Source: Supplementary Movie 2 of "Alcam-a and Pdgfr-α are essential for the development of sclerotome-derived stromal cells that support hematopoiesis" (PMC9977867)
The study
The authors image living zebrafish embryos to study the developmental origin and behaviour of the stromal cells of the caudal hematopoietic tissue, a blood-forming niche in the tail, and test molecules that may be involved.

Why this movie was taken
It is part of the basic description of a reporter line in an embryo with no knockdown or drug. A live Tg(pax3a:eGFP; TCF:nls-mCherry) embryo was imaged by confocal microscopy in the caudal region. Green is eGFP from the pax3a reporter, whose level differs between cell types; pigment cell precursors from the neural crest are also labelled, strongly. Red is nuclear mCherry from a TCF-driven reporter expressed in somite cells and inherited by cells derived from them. A 3D rendering comes first, then a time-lapse, one image every 6 min for 8 h from 24 hpf (hours post-fertilisation). The view rotates and pauses, so frames are not evenly spaced in time. In the side view anterior is left, dorsal up. Printed labels include NT (neural tube), NC (notochord) and left somite. Printed stages: 24 hpf in the first frame, 32 hpf in the last. Scale bar 50 µm.

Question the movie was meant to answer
Which cells in and around the caudal somites carry the pax3a reporter, at what level, and what do they do over these hours?

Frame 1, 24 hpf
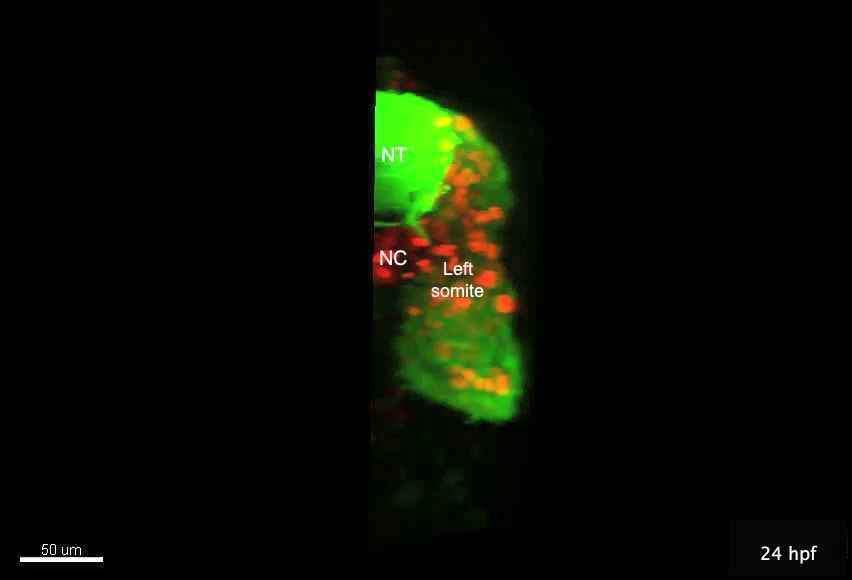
This is a cross-section-like view of one side of the tail at 24 hpf, when the caudal somite is already separating into regions with different fates. Most of a zebrafish somite becomes muscle. Its outer dermomyotome-like layer supplies muscle progenitors and its ventral part includes sclerotome, a source of mesenchyme. Below it, around the caudal vein, the caudal hematopoietic tissue will form, where stromal cells and vessels support incoming blood stem cells. The experiment asks whether pax3a-reporter cells in or around the somite contribute to that stroma. Nuclear mCherry helps recognise somite derivatives, but notochord nuclei carry it too, so position matters as well.

The neural tube has by far the strongest eGFP, consistent with pax3a activity in dorsal neural progenitors and neural crest; eGFP is stable, so it may also report past expression. In the somite, eGFP is graded: weak in the mCherry-rich centre beside the notochord, moderate along the dorsolateral edge, and highest at the ventral tip, where several nuclei appear double-labelled. That tip still has a fairly sharp lower border, and the territory beneath holds only faint signal, so few if any strongly labelled cells occupy the future niche. Whether the ventral cells stay or leave is what the time-lapse can show.

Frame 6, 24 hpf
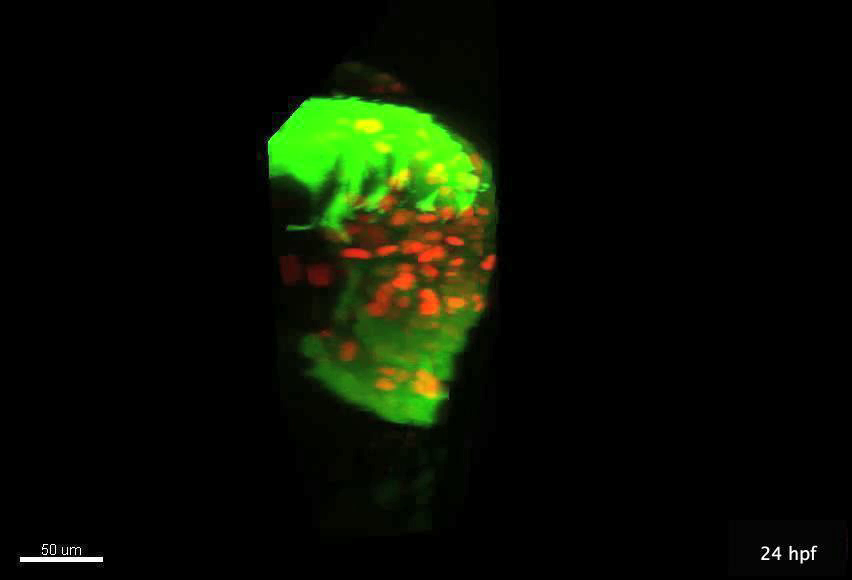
No developmental time passes here; the same 24 hpf tissue is being turned, which shows how the labelled cells are arranged along the tail. The ventral eGFP domain continues along the body axis as a band at the somite's lower border, with double-labelled nuclei just above it. Its edge stays compact and the future niche beneath remains faint, so there is still no clear sign of cells leaving the somite.

At notochord level, many mCherry nuclei with little eGFP look elongated along the axis, as expected if these cells are becoming muscle fibres and have probably reduced pax3a activity. The turn also separates a few large, dim notochord nuclei from brighter neighbours, so some nuclei that seemed to lie in the notochord probably belong to medial somite.

Strongly eGFP-positive strands reach ventrally from the neural tube. They may be neural crest cells starting down the medial pathway, or neural cell processes; a still view cannot decide.

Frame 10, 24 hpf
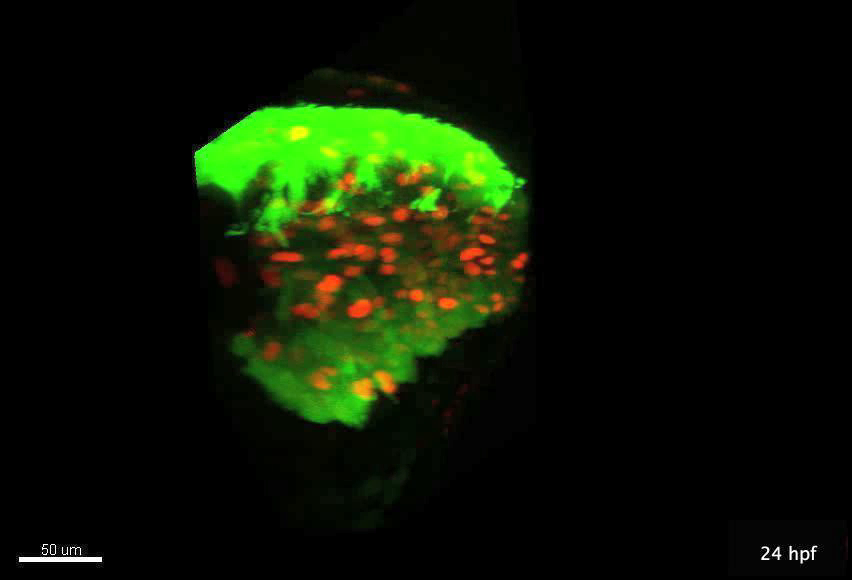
The embryo is still at 24 hpf and only the viewing angle changes, so no cell has moved, but the turn tests which cells really carry both reporters. Along the lower edge of the neural tube, several nuclei that looked double-labelled now read mainly as mCherry-positive, so their eGFP was probably overlap from neural tissue. The nuclei at the ventral somite tip keep their mixed signal and separate into a few distinct nuclei. This strengthens the case that they are somite-derived cells with pax3a-reporter activity, though overlap with neighbours remains possible.

Below the neural tube, one strongly eGFP-positive body now looks angular and nearly detached, with thin extensions around it. That favours neural crest cells on the medial pathway over neural processes, at least for some strands.

A faint, fine projection near the ventral nuclei may be an early protrusion, but the future niche still lacks strongly labelled cells.

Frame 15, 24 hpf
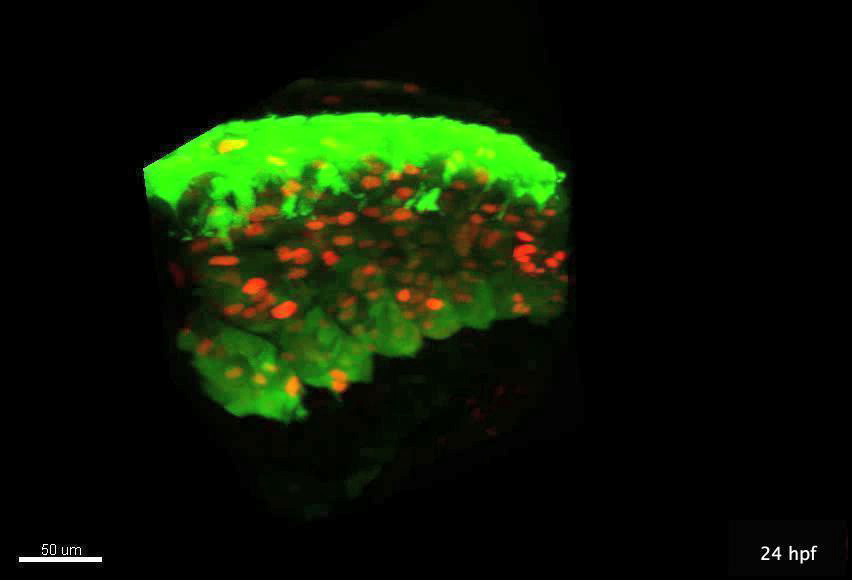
The tissue is still at 24 hpf and only being turned, but the near-side view suggests that the ventral pax3a-reporter domain is segmental. What I called a compact, continuous band now resolves into rounded lobes, with a dark groove separating the two most anterior ones. Each lobe is wider than a single cell, so most are probably the ventral ends of successive somites, with the grooves as somite boundaries.

The brightest double-labelled nuclei that seemed to form one group now fall on different lobes, so more than one somite probably contributes such cells. The anterior lobe is largest and has the most of these nuclei. Anterior somites are older, so this could reflect maturation, although perspective and the cut face may exaggerate it.

The fine projection below one ventral nucleus persists across angles, which favours a real cell protrusion. The future niche beneath remains only faintly labelled, so departure of somite cells is still untested.

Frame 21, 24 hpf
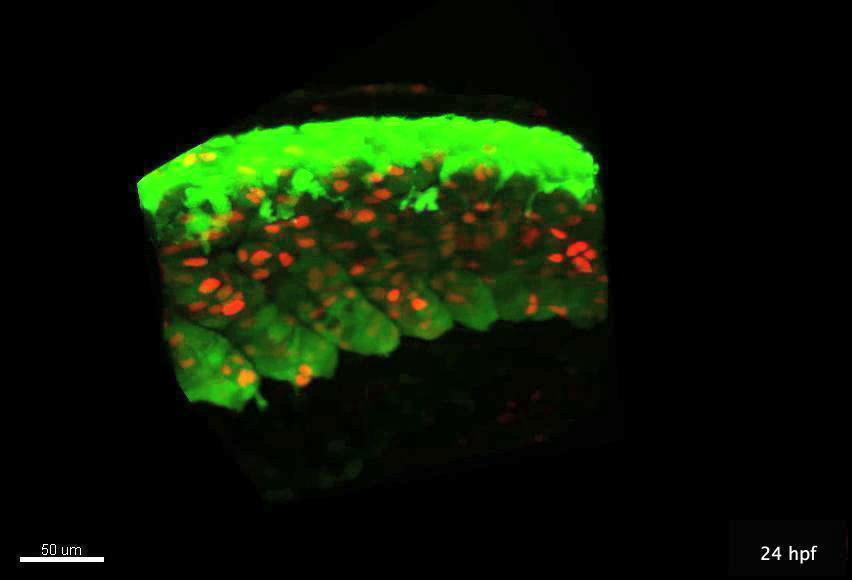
The embryo is still at 24 hpf, but the near-lateral view now supports the segmental reading: the ventral pax3a-reporter domain is built from successive somites. At least five lobes are separated by parallel grooves slanting ventrally and posteriorly, as expected for boundaries in the ventral arms of chevron-shaped somites. eGFP weakens toward the younger posterior somites, which fits increasing expression or eGFP accumulation with somite age, although tissue depth could contribute.

eGFP covers much of each lobe rather than only its tip, so it probably includes dermomyotome-like muscle progenitors. Moderate eGFP alone therefore cannot identify stromal precursors.

The anterior somite has a short, eGFP-positive projection at its ventral-posterior corner, clear of the smooth border. It could be a cell starting to extend out or one already partly detached; a static volume cannot distinguish these. The other ventral borders are mostly smooth and the future niche remains faint, so any exit is at most beginning.

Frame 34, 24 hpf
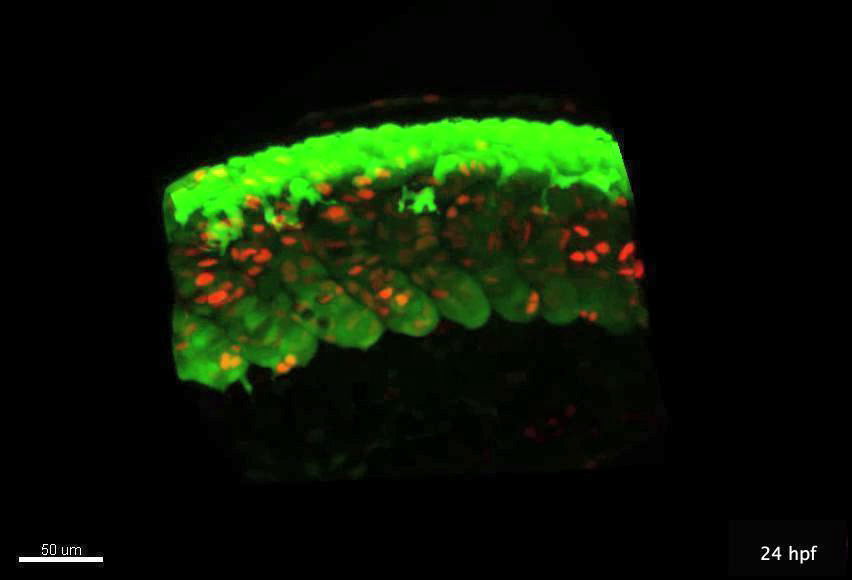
No time passes at 24 hpf, but the near-lateral view shows the somite series at more comparable depths. About seven or eight ventral lobes are now visible, and the anterior ones are no longer clearly largest, so that size difference was mainly perspective. eGFP still fades in the most posterior lobes, which favours an age-related gradient. Compact double-labelled clusters sit at the ventral margins of the two most anterior somites, whereas the bright pair in a middle somite lies higher. This could mean that stromal precursors gather ventrally as somites mature, but position alone does not prove fate.

The projection from the anterior somite remains a thin process attached at its base, favouring a cell extending out over a detached one. The next somites have at most small points.

Dorsally, a strongly eGFP-positive, branched cell stands clear of the neural tube, supporting migrating neural crest. Dim mCherry nuclei in the ventral territory lack obvious eGFP, so their origin is uncertain.

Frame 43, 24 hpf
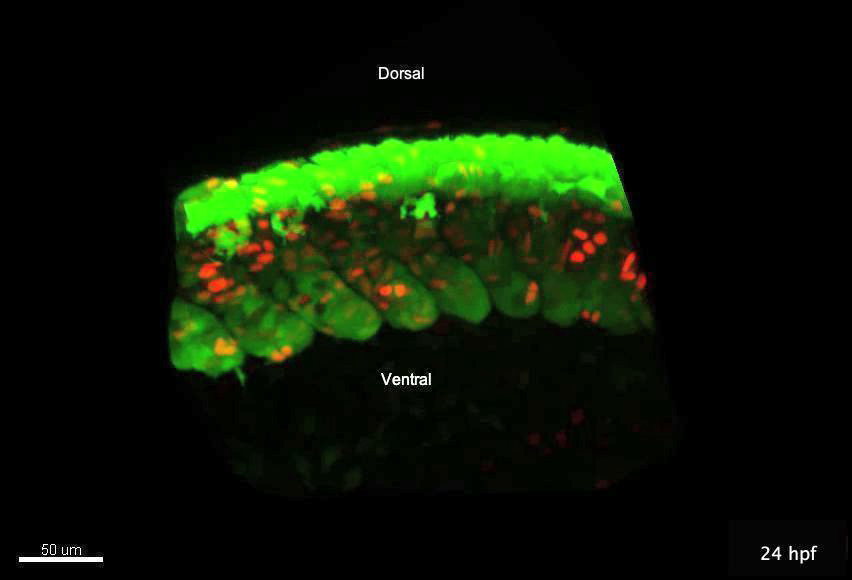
The embryo is still at 24 hpf and the tissue is only tilted slightly, so no cell behaviour can be read here, but the tilt gives another check on co-labelling. In the middle somite, the two bright nuclei differ: the anterior one is mainly mCherry-positive, while its posterior neighbour keeps a moderate eGFP share that could be its own or come from the surrounding lobe. The ventral clusters of the two most anterior somites keep a stronger mixed signal, which makes them the better candidates for somite-derived cells that carry the pax3a reporter.

The anterior somite's thin process stays attached, whereas the small points on the neighbouring somites flatten into smooth borders. Only one somite therefore shows a convincing extension into the future niche. The branched, strongly eGFP-positive cell stays separate from the neural tube, as expected for neural crest. The ventral territory still holds only faint eGFP and a few dim mCherry nuclei, a baseline for judging later arrivals.

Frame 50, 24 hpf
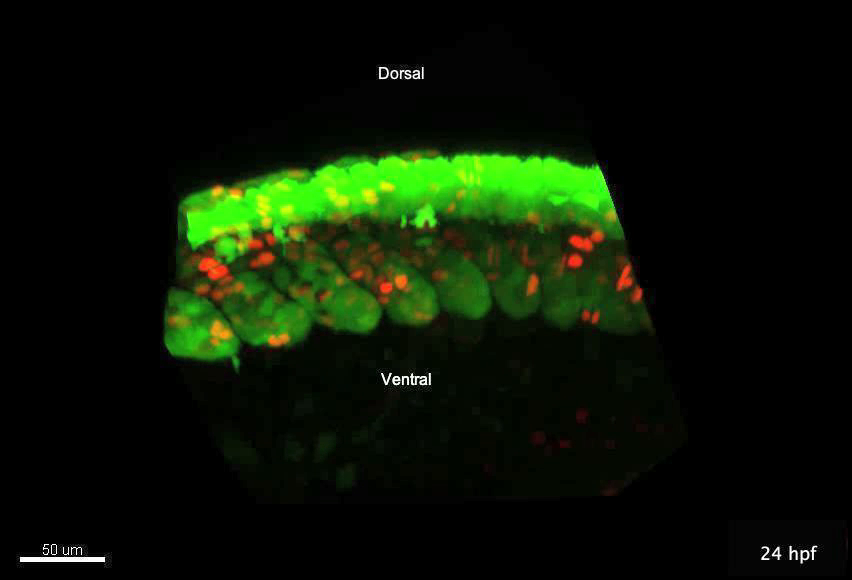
The embryo is still at 24 hpf and only being tilted, so the cells have not moved; the new angle mainly refines which somite cells carry both reporters. The middle-somite pair separates further: the anterior nucleus is now almost purely mCherry-positive, while its neighbour keeps a mixed signal. The neighbour may be a somite cell with pax3a-reporter activity, or may just lie within an eGFP-positive lobe. In the most anterior somite, the ventral cluster separates into about three mixed-signal nuclei, which favours a small group of cells over one large one.

The gap between the branched, strongly eGFP-positive cell and the neural tube nearly closes, so the cell probably lies close beside the tube and, if it is neural crest, has not migrated far. The anterior somite's process still reaches its ventral border, and the future niche remains nearly empty of eGFP-positive cells.

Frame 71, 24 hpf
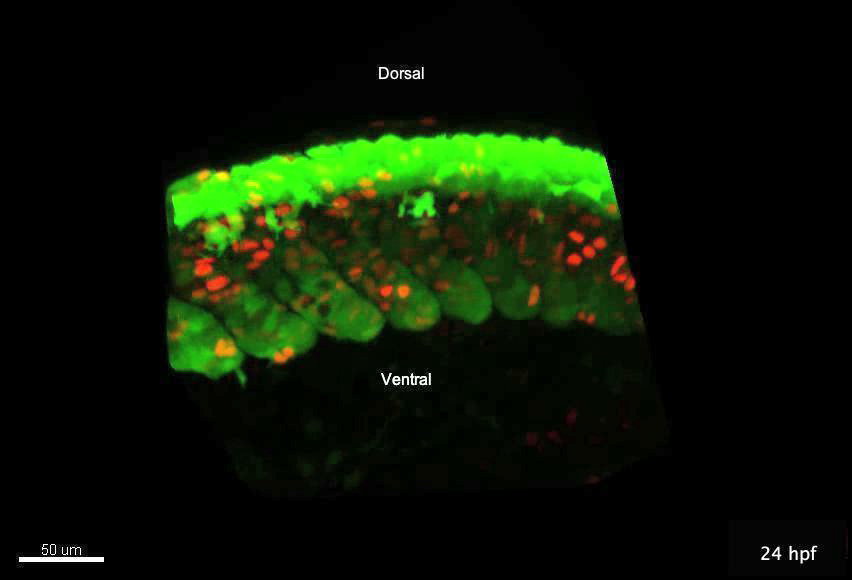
The embryo is still at 24 hpf and only being tilted, but this angle opens up the region between the neural tube and the ventral somite lobes, showing that somite cells differ in pax3a-reporter level by region. At notochord level, many mCherry nuclei, several elongated along the axis, sit in tissue with little eGFP, while the ventral lobes stay clearly positive. This fits central cells becoming muscle and ventral cells remaining progenitors, though some of these nuclei may be notochord.

The branched, strongly eGFP-positive cell again stands clear of the neural tube. As the view tilts, it shifts less than the tube but opposite to the lobes, so it probably lies at a depth between them, as expected for neural crest on the medial pathway.

In the second somite, the mixed-signal nuclei sit right at the ventral margin, slightly bulging the border. This could precede exit, but only the most anterior somite has a clear process, and the future niche remains almost empty.

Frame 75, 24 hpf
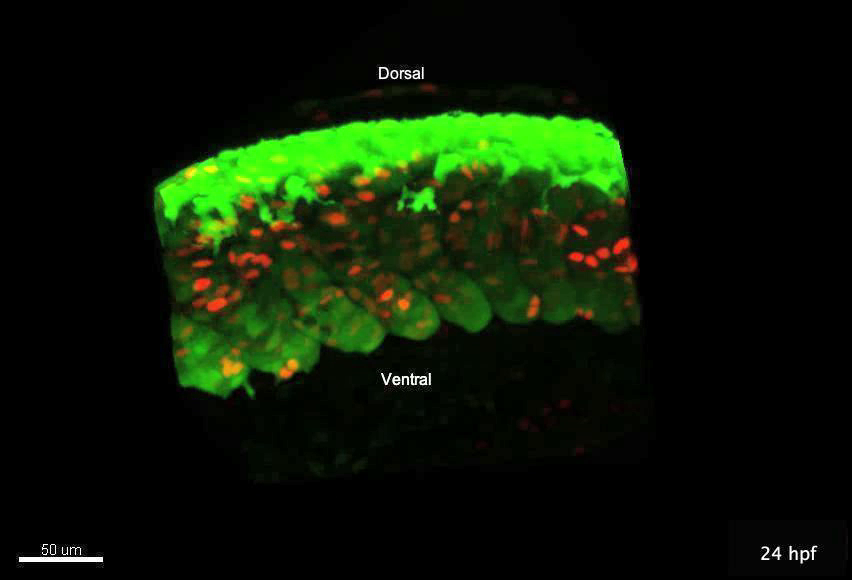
The embryo is still at 24 hpf and only the view tilts, now exposing the lower flank of the neural tube, where cells with the strongest pax3a reporter signal occur as separate ventral strands. The two anterior clusters are largest. The branched cell lies about two somite lengths behind them, and a thin strand still joined to the tube lies about two more behind that. In zebrafish, trunk neural crest enters the medial pathway in segmental streams, anterior first, and this pattern fits that, although the spacing here is only approximate.

Dim mCherry nuclei also lie in a thin layer dorsal to the neural tube, probably skin or fin fold. mCherry alone therefore does not prove somite origin, and the dim ventral nuclei could be similar.

At notochord level, the bright posterior nuclei shift from a scattered group into a near-row, so several share a dorsoventral level at different depths; they have little eGFP. The anterior somite's process remains, and the future niche is still nearly empty.

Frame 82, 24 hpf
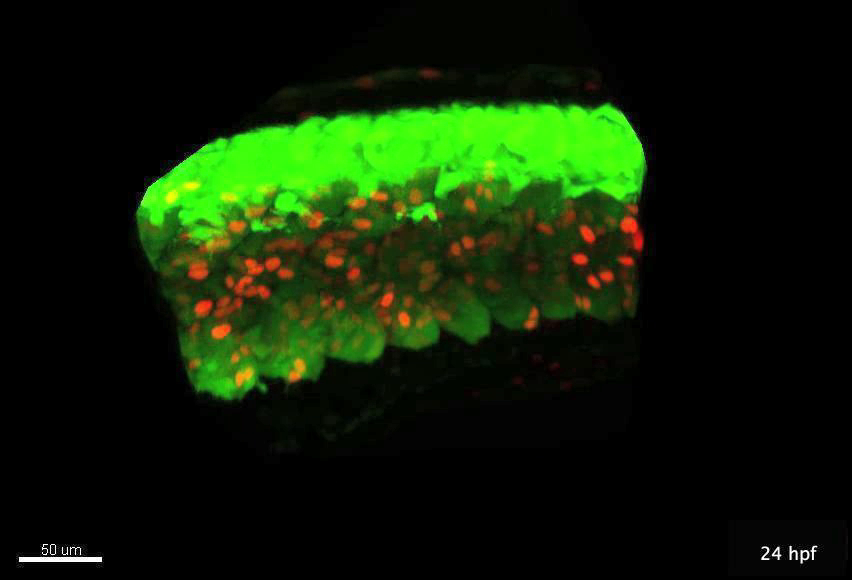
The embryo is still at 24 hpf and is only being tilted, bringing more of its dorsal side into view, so no cell has migrated. Low-eGFP, rounded domains holding mCherry nuclei now overlap the lower flank of the neural tube, most clearly posteriorly. They are probably the dorsal ends of somites. They look dimmer than the ventral lobes, which suggests stronger pax3a-reporter activity ventrally, though the very bright tube beside them makes dim tissue hard to judge.

The posterior mCherry nuclei that formed a near-row spread into a loose ring with little eGFP. They therefore occupy several depths, and the row does not mark a cell layer; they could be medial somite or notochord cells.

The clusters of the two most anterior somites stay at the ventral margin, and both keep their mixed signal at this angle too, which strengthens the case that these nuclei belong to pax3a-reporter cells. The anterior process shortens to a stub and the branched cell nearly meets the tube, both probably from foreshortening. The future niche still lacks strongly eGFP-positive cells.

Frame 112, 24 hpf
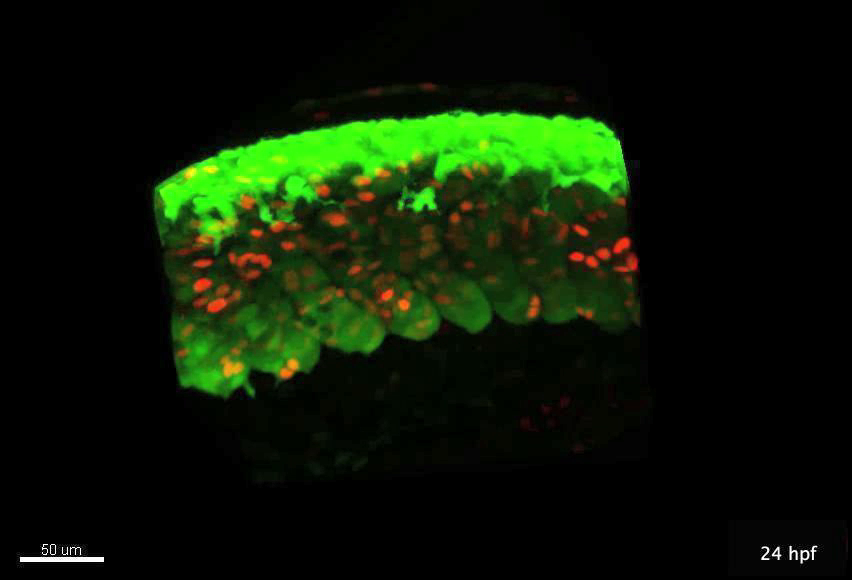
The embryo is still at 24 hpf and is only being tilted back toward the side view, so no cells have moved. The somites' dorsal domains now overlap the neural tube less, yet remain dimmer than the ventral lobes. This strengthens the case that pax3a-reporter level is truly higher ventrally, not merely masked dorsally by the tube.

The most anterior somite's process lengthens again, confirming that its shortening came from foreshortening. The second somite's margin also shows small points beside its nuclear cluster, possibly early protrusions, but similar points faded at other angles. The cluster itself has kept a mixed signal through every tilt, as expected for real double labelling.

Farther posteriorly, a pair of mCherry-rich nuclei lies near a groove between somites. It seemed to bulge from the ventral border but now sits within it, so it has not clearly left. The branched, strongly eGFP-positive cell separates from the tube with fine extensions, as expected for neural crest. The future niche remains nearly empty of eGFP-positive cells.

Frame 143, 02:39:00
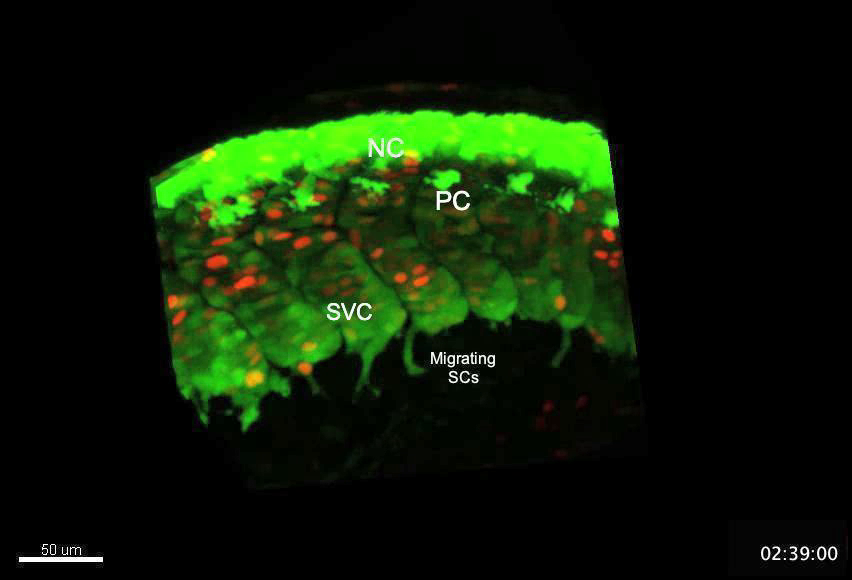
Somite-derived cells are now extending into the future niche, as the time-lapse shows for the first time. For about the first half hour the ventral borders stay mostly smooth apart from the anterior process. The third and fourth somites then put out fine pax3a-reporter-positive spikes by about 00:40, the second follows after 01:00, and the first somite's process thickens into the broadest extension. By 02:39 the third and fourth somites' processes reach about 30 µm. A somite at least two farther back starts near 02:00 and nearly matches them, while the fifth still shows only short nubs. Older somites therefore tend to start first, but neighbours do not follow strict age order, so local cues probably also matter. The cells probably lead with a protrusion and pull the body after it: in the second somite, one nucleus of the mixed-signal pair now sits at the border above a process. No cell has clearly detached.

I overrated the bright double-labelled clusters as predictors, since the third and fourth somites send out processes without such nuclei at their bases. The printed "SVC" probably means somite ventral cells, the lobes these processes come from.

Dorsally, more strongly eGFP-positive cells (PC, probably pigment cell precursors) separate from the tube at roughly somite spacing, as expected for neural crest. "NC" here lies over the neural tube, so it probably means neural crest.

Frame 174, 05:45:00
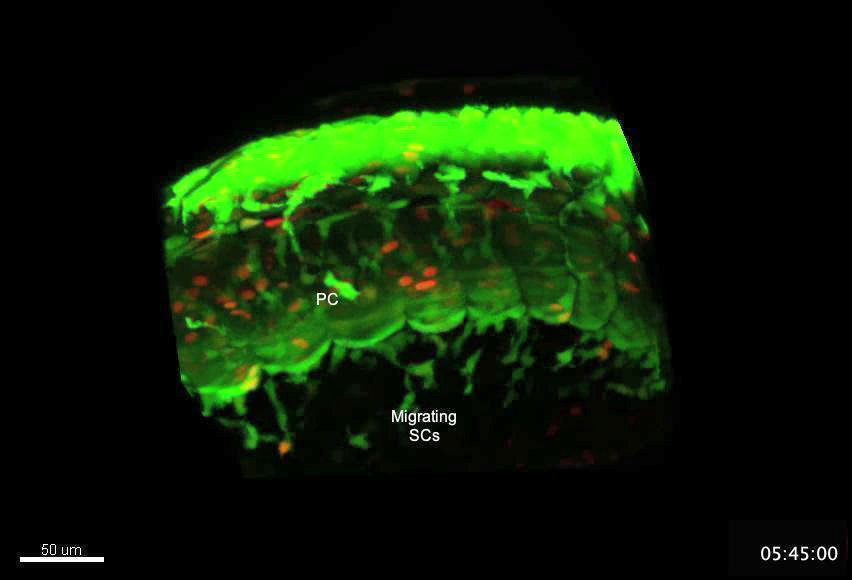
Somite-derived cells are now leaving and colonising the future niche. The first to come clearly free is a cell from a posterior somite, detached by about 03:20, so exit does not wait for the anterior somites to finish. The clearest link to a somite is the double-labelled nucleus at the second somite's border: it travels down with its pax3a-reporter-positive cell, covering about 45 µm in a little over 2 h, then stays in place from about 05:10. Single stalks multiply along the series; by 05:45 several branched cells appear detached, while others still trail thin links. Their irregular, elongated shapes suggest mesenchymal migration, and most carry much less eGFP than the pigment precursors. Double-labelling does not dictate exit, since bright nuclei in the first and a posterior somite remain at the margin.

The somites' ventral rim brightens by about a quarter, probably as progenitors stay at the edge around differentiating muscle. The centre of the anterior somites dims by about a fifth around 04:00, within half an hour. That is too fast for loss of stable eGFP and coincides with superficial cell outlines disappearing, so a depth shift probably explains it. Dim eGFP-positive strands also come into view beside the notochord. They could be deeper crest, or ventral sclerotome cells, which are known to move dorsally around the notochord (PMC6235400).

Dorsally, strongly eGFP-positive cells elongate. One (PC) appears mid-somite, dim at about 04:40 and bright by 05:45, probably a neural-crest pigment precursor emerging from another depth. Reporter signal alone therefore cannot identify stroma; level and route are needed.

